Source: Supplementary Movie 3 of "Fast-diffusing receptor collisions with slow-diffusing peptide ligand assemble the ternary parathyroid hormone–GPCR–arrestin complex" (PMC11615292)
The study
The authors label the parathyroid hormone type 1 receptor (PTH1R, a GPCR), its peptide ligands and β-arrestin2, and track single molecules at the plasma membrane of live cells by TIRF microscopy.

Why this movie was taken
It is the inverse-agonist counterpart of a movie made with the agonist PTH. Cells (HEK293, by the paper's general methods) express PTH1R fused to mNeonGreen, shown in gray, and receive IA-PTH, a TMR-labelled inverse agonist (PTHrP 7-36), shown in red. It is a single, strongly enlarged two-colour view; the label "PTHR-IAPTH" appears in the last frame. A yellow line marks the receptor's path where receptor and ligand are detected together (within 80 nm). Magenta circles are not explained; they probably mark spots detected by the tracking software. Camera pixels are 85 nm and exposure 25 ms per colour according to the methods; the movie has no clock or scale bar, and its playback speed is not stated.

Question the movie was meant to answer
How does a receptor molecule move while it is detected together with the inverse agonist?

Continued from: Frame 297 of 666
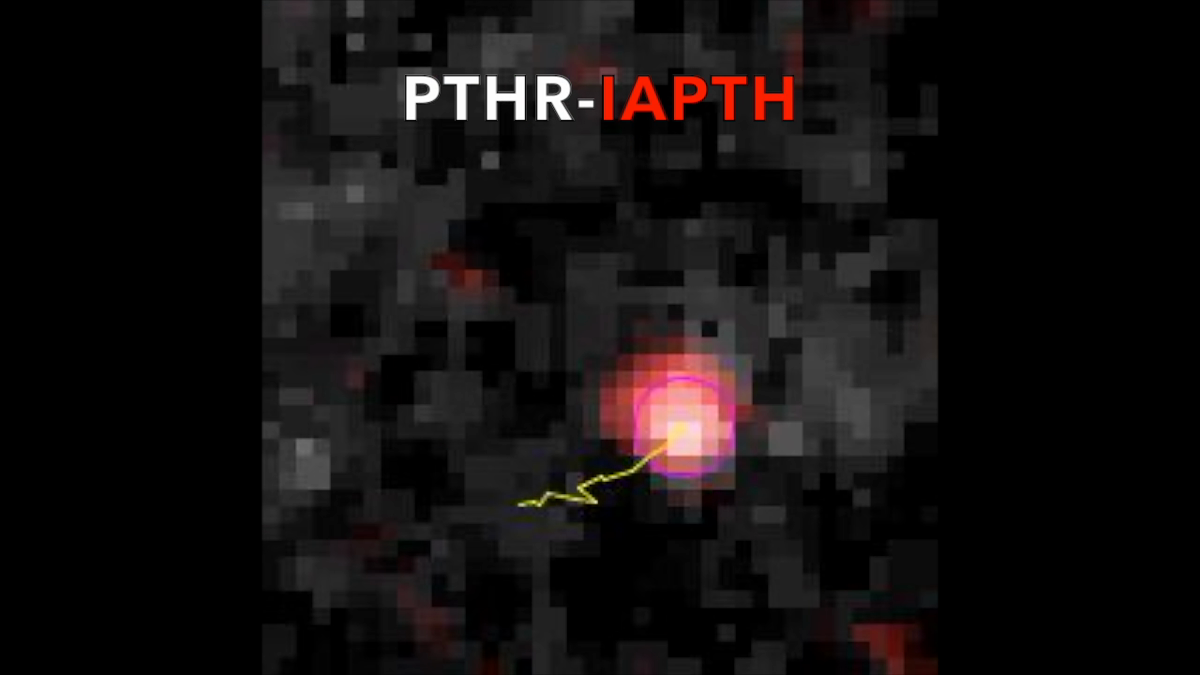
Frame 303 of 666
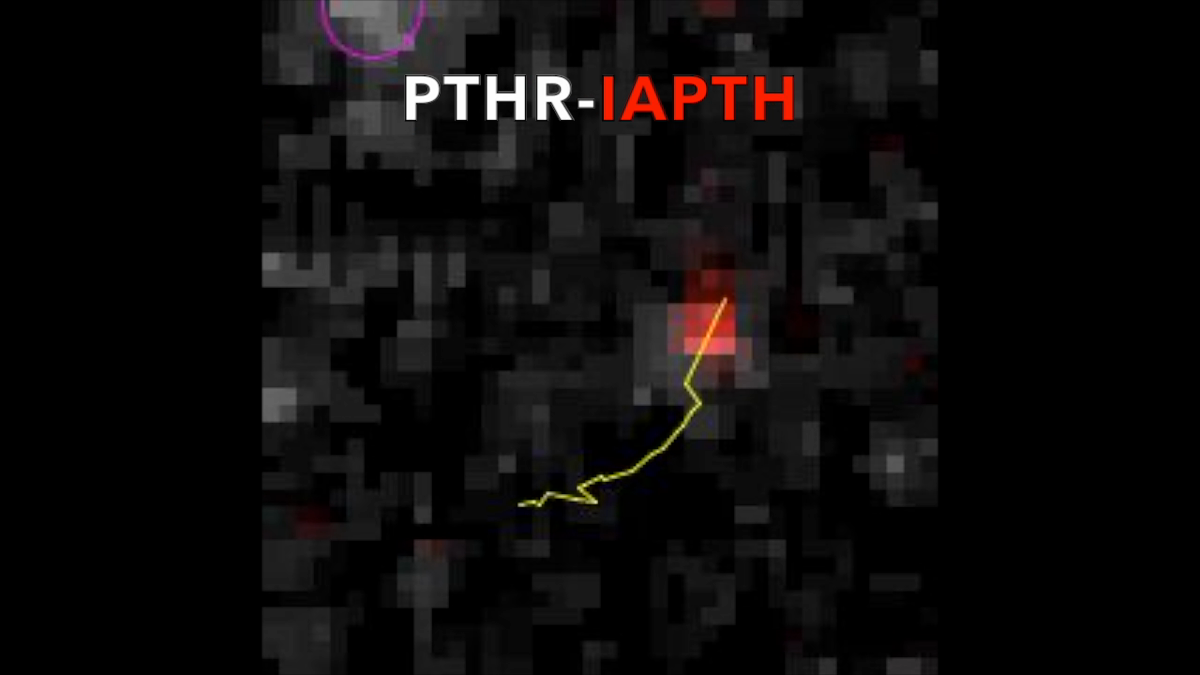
The PTH1R–IA-PTH complex has not been captured: after its brief slowing it moves on, and both partners then dim. PTH1R advances, makes a small turn of about 0.12 µm, and the co-detection path then lengthens by nearly 0.5 µm, its longest segment so far. The path now spans about 1.5 µm end to end, so a small corral no longer fits. It is also straighter than expected: random headings with steps of these sizes would rarely carry a receptor so far. That hints at something beyond free diffusion, such as a membrane channel between barriers, local membrane flow, or transport of a carrier just under the membrane. One path singled out because it moved is weak evidence, however, and no marker separates these.

The receptor's detection has lapsed at the end, but dim PTH1R and weaker IA-PTH remain near the path's end. Dissociation alone would not dim the receptor. Motion blur during a fast step, or membrane moving away from the coverslip, could dim both; separate blinking or bleaching is also possible. Internalisation is not shown.

Receptors without clear ligand reappear farther off, two at first, then one per view.

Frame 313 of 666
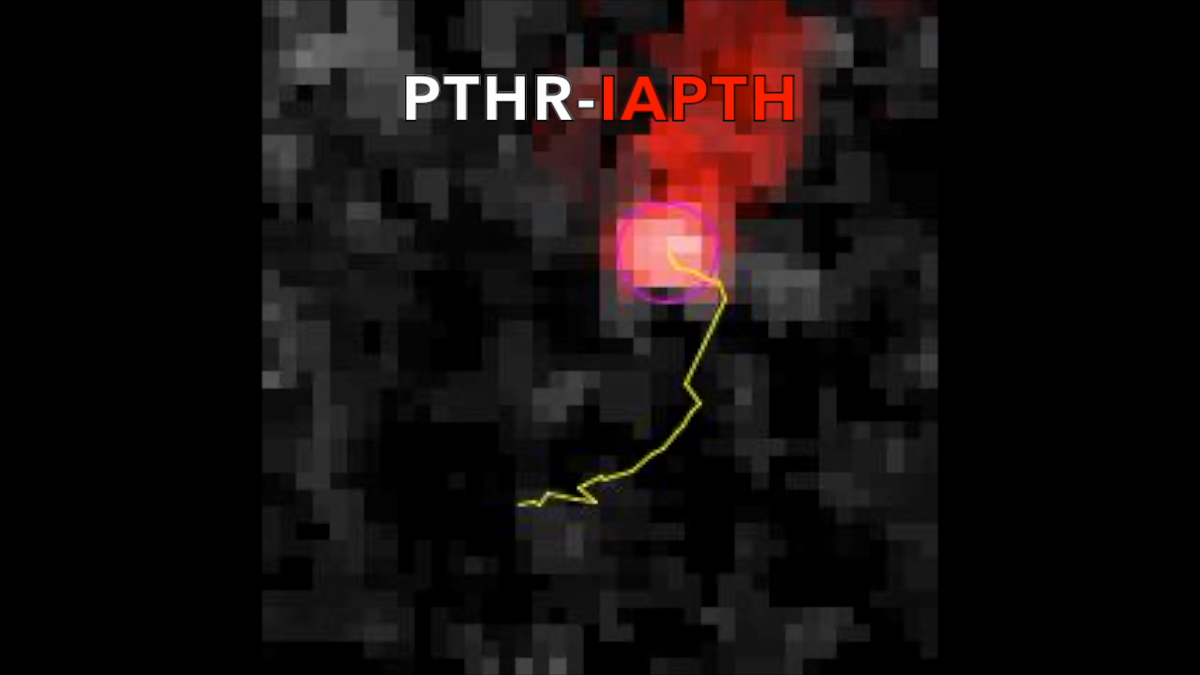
The PTH1R–IA-PTH complex has survived its dimming: both partners brighten again together near the end of the path, and the receptor is redetected there. This argues against dissociation or internalisation as the cause. Motion blur during the long step, or a brief excursion of the membrane away from the coverslip, fits better, though mNeonGreen blinking could have added to the lapse.

PTH1R now moves more slowly and turns, in steps of about 0.1, 0.2 and 0.1 µm, with IA-PTH staying within roughly 0.1 µm. Because the path curves, its end-to-end span remains near 1.5 µm. Such variation in step and heading still fits diffusion in the bilayer, with no sign of arrest.

In the last view, a broad, irregular IA-PTH signal over 1 µm long abruptly appears beside the complex. It is probably fast-moving or clumped peptide near the membrane, and its contact with the complex is not evidence of further binding. Another receptor near the field's edge is detected for several views, then lost.

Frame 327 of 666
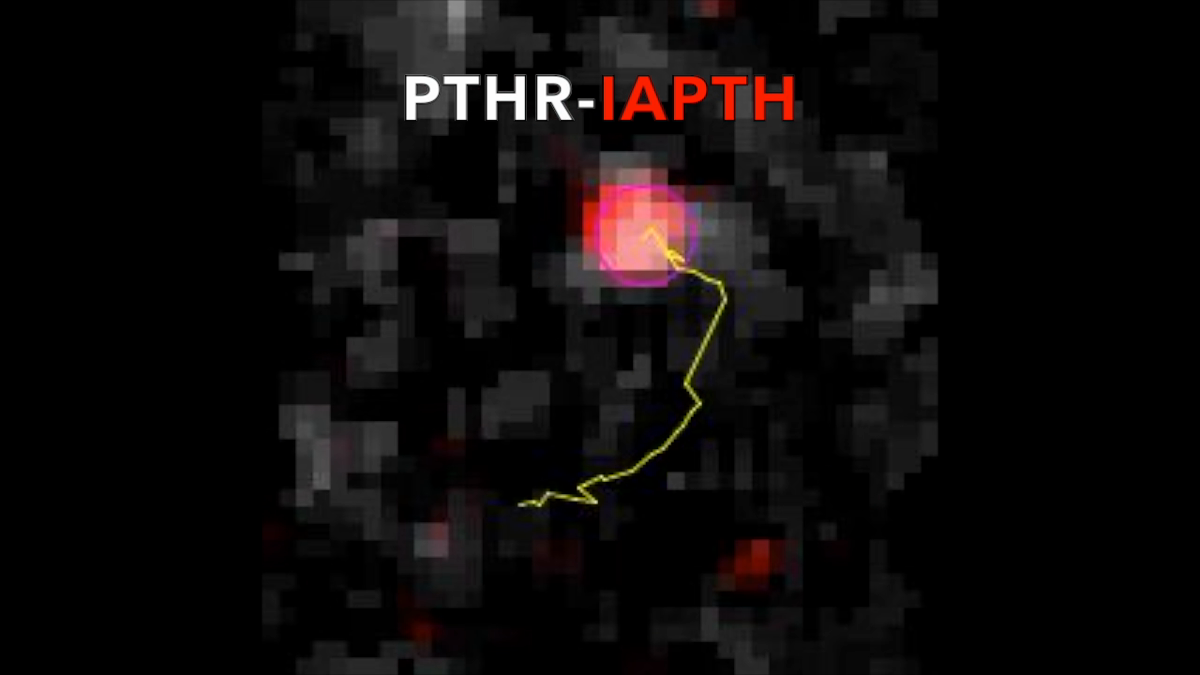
The PTH1R–IA-PTH complex has slowed sharply without coming apart, its first sustained pause since the path began. For most of the interval the receptor jiggles within roughly 0.1 µm, so the path folds into a small knot. It then shifts about 0.2 µm and partly turns back, ending only about 0.16 µm from where it began. After the earlier run, this suggests a switch to transient confinement, perhaps at a cytoskeletal barrier, a scaffold or a clathrin structure, none of which is marked here. Random diffusion can also produce a few short steps, and the late shift argues against firm immobilisation so far.

The broad IA-PTH signal beside the complex clears within one view, and another appears about 1 µm away before vanishing, as expected for passing peptide. Strong IA-PTH stays on the receptor, so its ligand signal was not spillover. The ligand's outline varies and briefly trails toward the receptor's previous position, probably from motion during exposure or noise. Other receptor detections near the edges are brief.

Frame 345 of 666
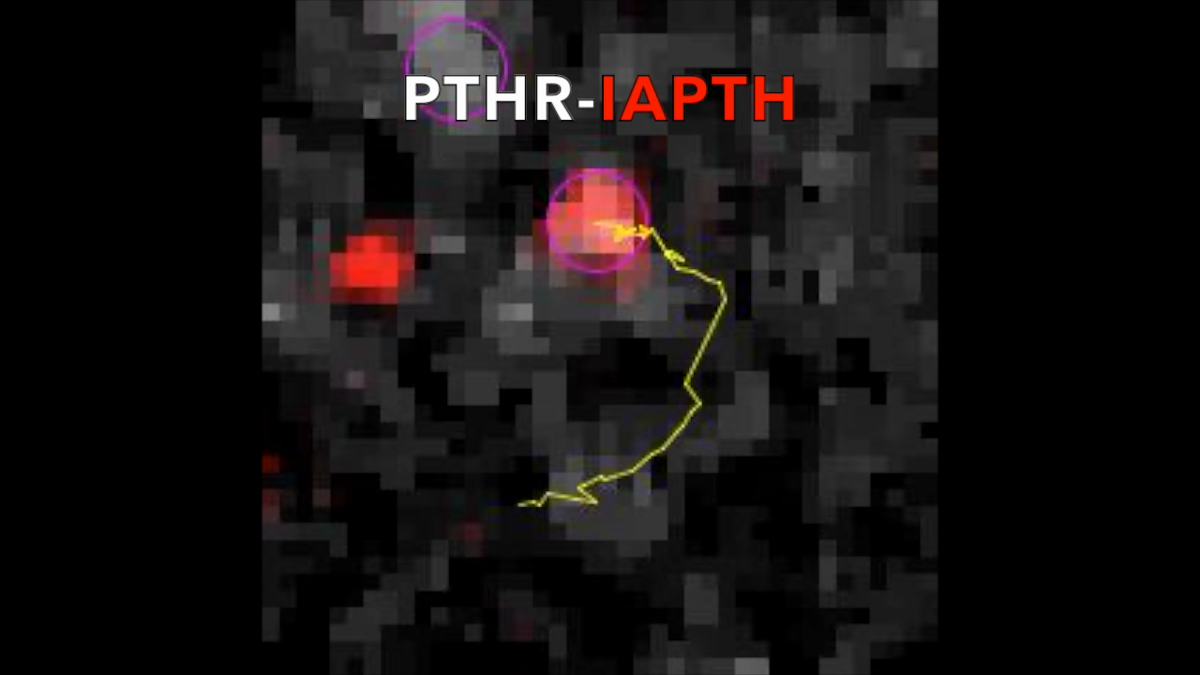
The PTH1R–IA-PTH complex stays in its slow phase, but it creeps rather than sitting still. Since the last view the receptor pauses at one point, then at a second about 0.13 µm farther on, and ends near a third about 0.1 µm beyond that. At each pause it scatters by only about 0.03 µm or less, no more than an apparently fixed peptide does in this movie, so no jiggling within a pause can be resolved. The ligand creeps the same way while another IA-PTH nearby holds its place, so the movement belongs to the complex. Pauses joined by short hops fit hopping between neighbouring small compartments, or weak, reversible contact with a scaffold or membrane structure; a few short random steps could look similar. Firm capture would not let the complex advance about 0.25 µm.

Near the end PTH1R dims and is briefly undetected while IA-PTH stays clear, then the receptor is redetected with its ligand. Loss of mainly one label suggests mNeonGreen blinking or noise rather than dissociation or internalisation.

About 1.2 µm away, weak IA-PTH overlaps another detected PTH1R at frame 341; strong IA-PTH then lies within 0.2 µm, but no receptor is detected. This could be a new binding event with a dark receptor, or peptide landing nearby. No co-detection path supports binding.

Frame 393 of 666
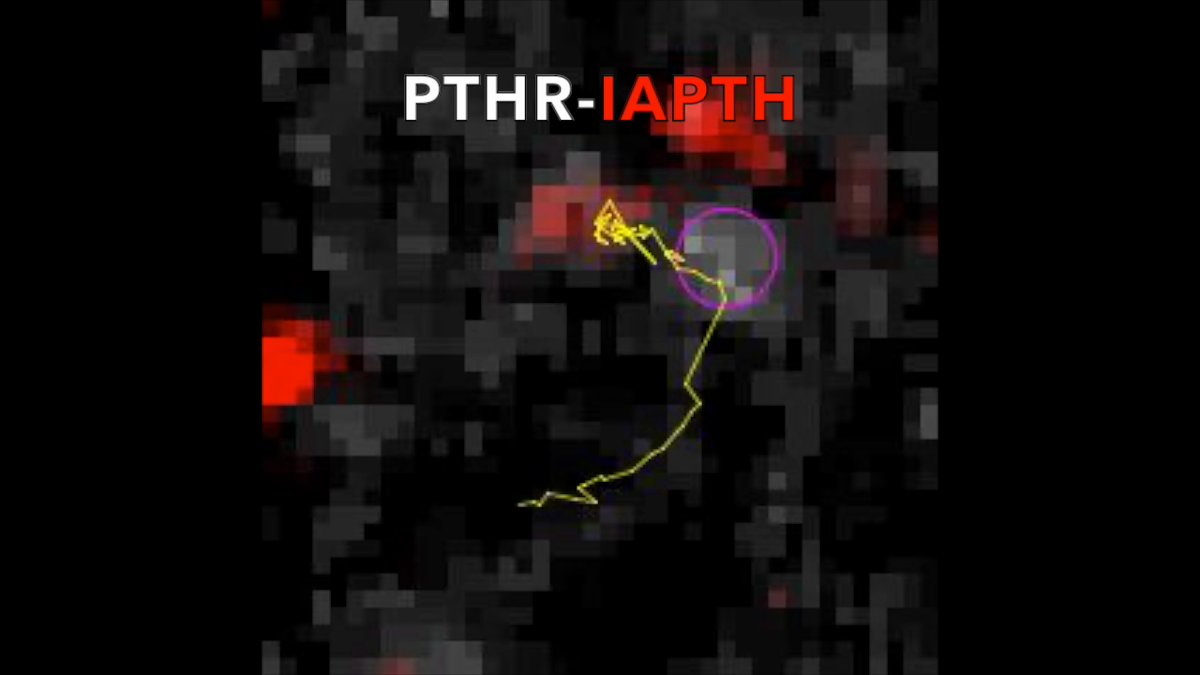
The PTH1R–IA-PTH complex is held in its tightest knot, and then slowly slips out of it while co-detection becomes patchy. PTH1R packs most of its positions into an area about 0.2 µm across. One excursion of 0.3–0.4 µm around frame 349 rests on a dim receptor detection that the ligand does not follow, so it is probably a localisation error or another receptor. The residual scatter is only somewhat larger than that of an apparently fixed peptide, so a small corral and reversible tethering cannot be told apart. Confinement happens without an activating ligand, but the structure responsible is not marked.

The path stops growing by about frame 371, yet the pair does not part there. IA-PTH remains, dimmer, and creeps about 0.2 µm out of the knot; PTH1R is still detected on or within about 0.15 µm of it at several frames up to 389. Intermittent mNeonGreen, or a separation just over the 80 nm limit, would end the drawn path without dissociation. Another PTH1R, detected about 0.6 µm away from frame 381, is present in the same frames as the one on the ligand, so it is a newcomer rather than the released partner.

The neighbouring IA-PTH holds within about 0.1 µm until frame 389 without a detected receptor, so the creep is not stage drift. Bright ligand at the field's edge may be the same peptide, now mobile, or another.

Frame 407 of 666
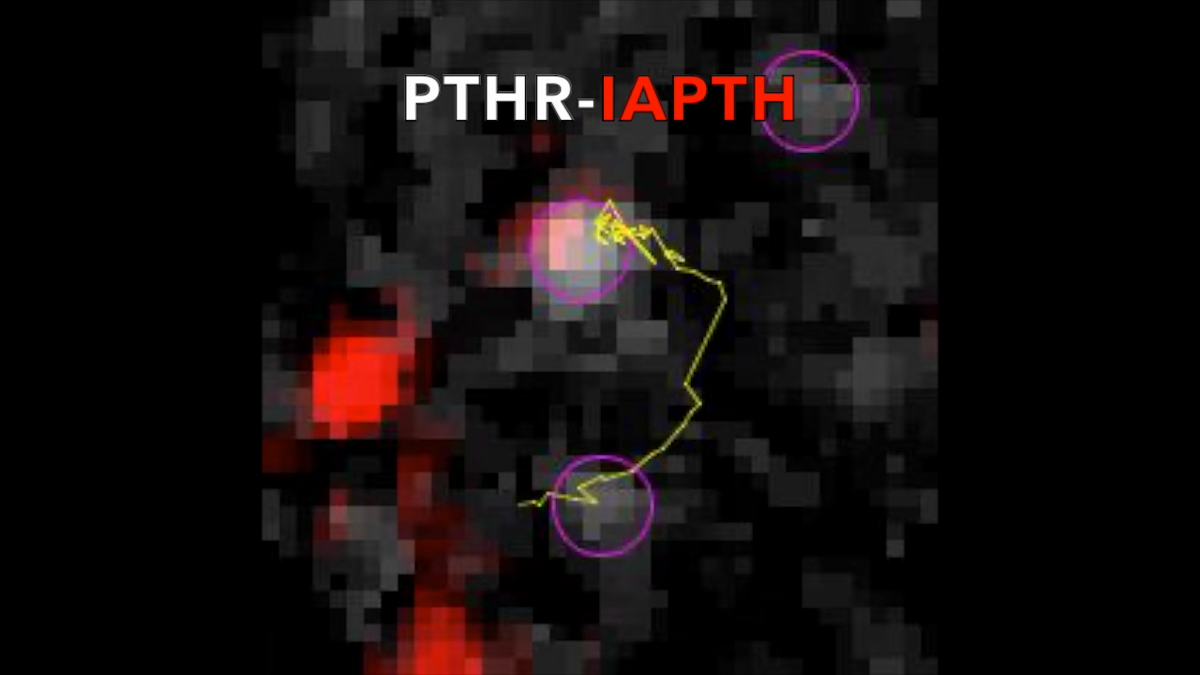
PTH1R and IA-PTH remain together as they edge away from the knot, so the pair probably outlived the end of its drawn path. IA-PTH is weaker but continuous, now about 0.2–0.3 µm outside the knot and still creeping outward. PTH1R is detected on it at frame 397 and again from 403 to 407, always within about 0.2 µm. In between, a receptor without clear ligand is detected once some 0.55 µm away across the knot, probably a different molecule. Ligand held on a blinking receptor explains this better than repeated dissociation and rebinding, though a second receptor could supply some detections. The receptor signal also becomes bright again, as it was before the knot, while IA-PTH stays dim, so the two dyes are changing independently. The path does not grow, so the software has not accepted these overlaps as the same track.

The bright IA-PTH near the field's edge shifts by about 0.15–0.45 µm within a few frames, back and forth, without a detected receptor. This argues against peptide stuck to the coverslip; a mobile clump or peptide on a dark receptor fits better. Two receptors without clear ligand appear at the end, one near the path's start.

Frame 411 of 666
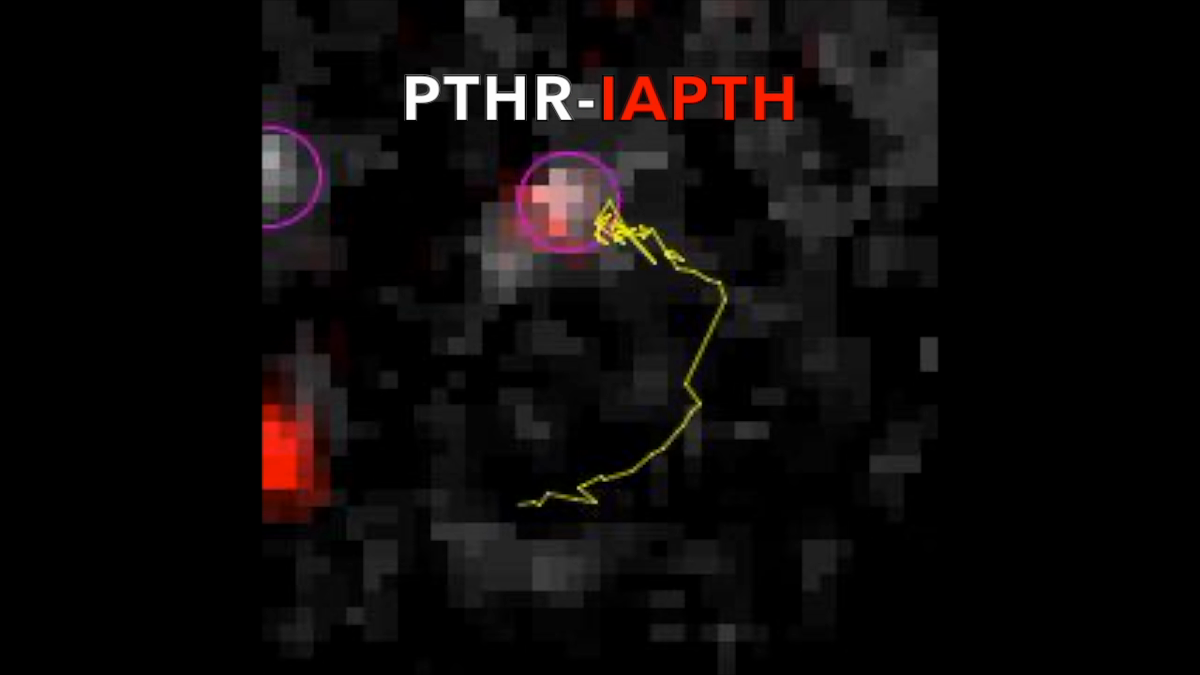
PTH1R and IA-PTH stay together beside the knot, and the receptor now does most of the apparent moving. At first the receptor barely shifts while ligand signal lies off-centre, about 0.2–0.25 µm away. By the end, the detected receptor sits almost on the peptide, roughly 0.3 µm from its previous position, while IA-PTH has moved less than 0.1 µm. A single bound pair should not separate like this, so a second receptor may hold the peptide and blink; poor localisation of the dim ligand and of a moving receptor could also mimic the gap. Weak PTH1R signal to one side, without a detection, makes a second receptor plausible. The path still does not grow, so this overlap is not accepted as co-detection.

The bright neighbouring IA-PTH jumps about 0.45 µm and then is cut off by the field's edge, still without a detected receptor, further evidence that it is mobile. The other receptors present at the start are lost at once, and one appears at the far edge.

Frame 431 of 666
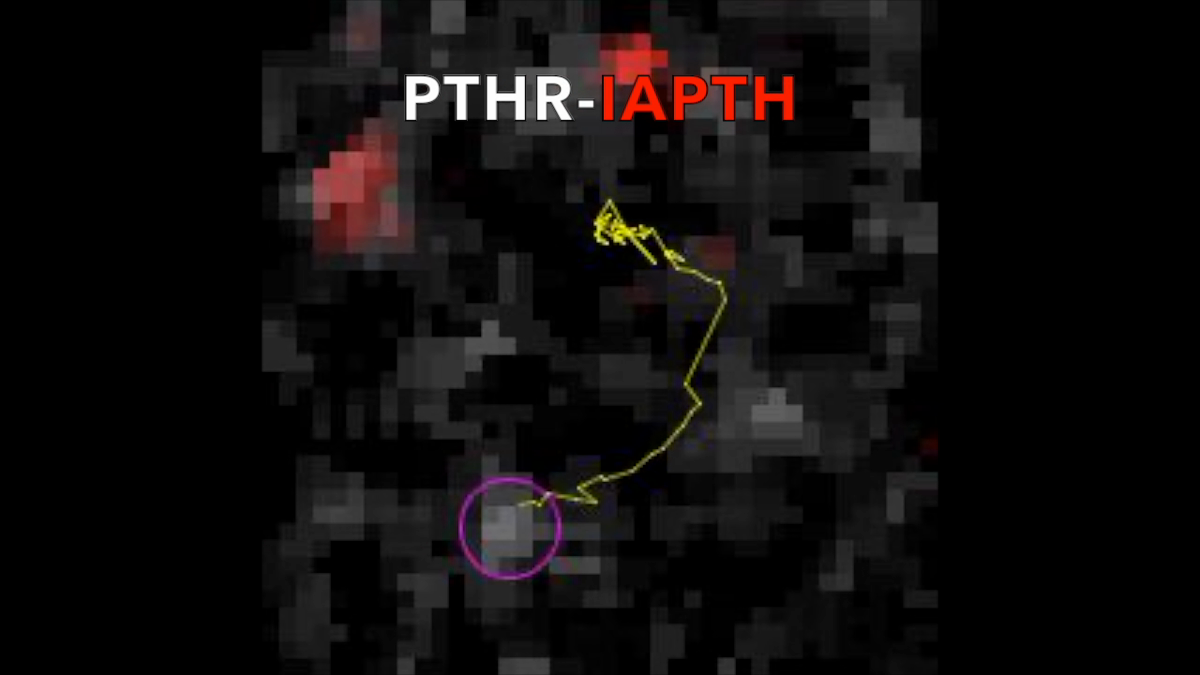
PTH1R and IA-PTH leave the patch beside the knot in the same direction, which fits a complex escaping its trap. To about frame 415 the receptor moves in small steps with ligand overlapping it; IA-PTH then shifts outward and PTH1R is next detected about 0.2 µm farther out, still touching it. The receptor is lost to detection, but a faint ligand trail continues outward for several frames, some 0.4–0.6 µm beyond the earlier place. At frame 427 bright IA-PTH appears farther along the same line, more than 1 µm from the knot, and a PTH1R is detected on it, centres within about 0.1 µm. The simplest reading is the same pair, moving fast enough to blur and dim on the way; a gap of a frame or two means a new arrival is not excluded, and the path does not grow. Confinement was therefore probably temporary and did not need the ligand to leave.

A second IA-PTH, which appears at about frame 415, holds within about 0.1 µm without a detected receptor, perhaps stuck to the coverslip or on an immobile dark receptor. Receptors without clear ligand appear at separate sites, probably different molecules, because detections more than 1 µm apart follow within a few frames.

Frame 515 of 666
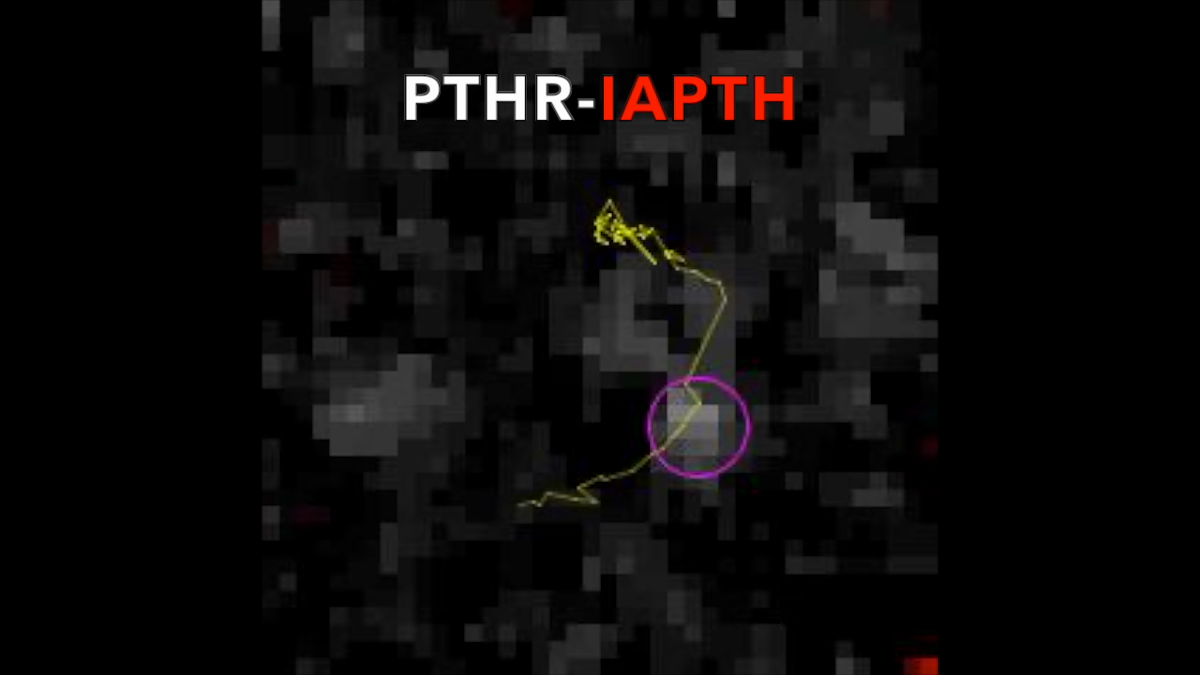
The escaped ligand keeps moving with a PTH1R and then leaves the field, after which the membrane mostly shows PTH1R without visible ligand. IA-PTH at the far side creeps about 0.2 µm, and from frame 441 to 445 a PTH1R is detected on or within about 0.2 µm of it, moving the same way. The ligand then travels roughly 0.7 µm farther and passes out of view around frame 460. Repeated shared detections fit a mobile receptor carrying peptide better than a crossing, although the path does not grow.

The other IA-PTH stays within about 0.1 µm for some 90 frames and vanishes within one view at about frame 507. No receptor is detected on it, so it was probably stuck to the coverslip or on a dark, immobile receptor; bleaching or release could end it. Its steadiness again rules out drift of the cell or stage.

Ligand-free PTH1R appears at scattered sites, once on the old knot at about frame 489 and then about 0.35 µm from it, but none is held there. This hints that the trap is temporary or selective. Detections are also becoming rarer, about one per frame now against nearly two earlier, probably through mNeonGreen bleaching, so fewer receptors can be seen to visit it.

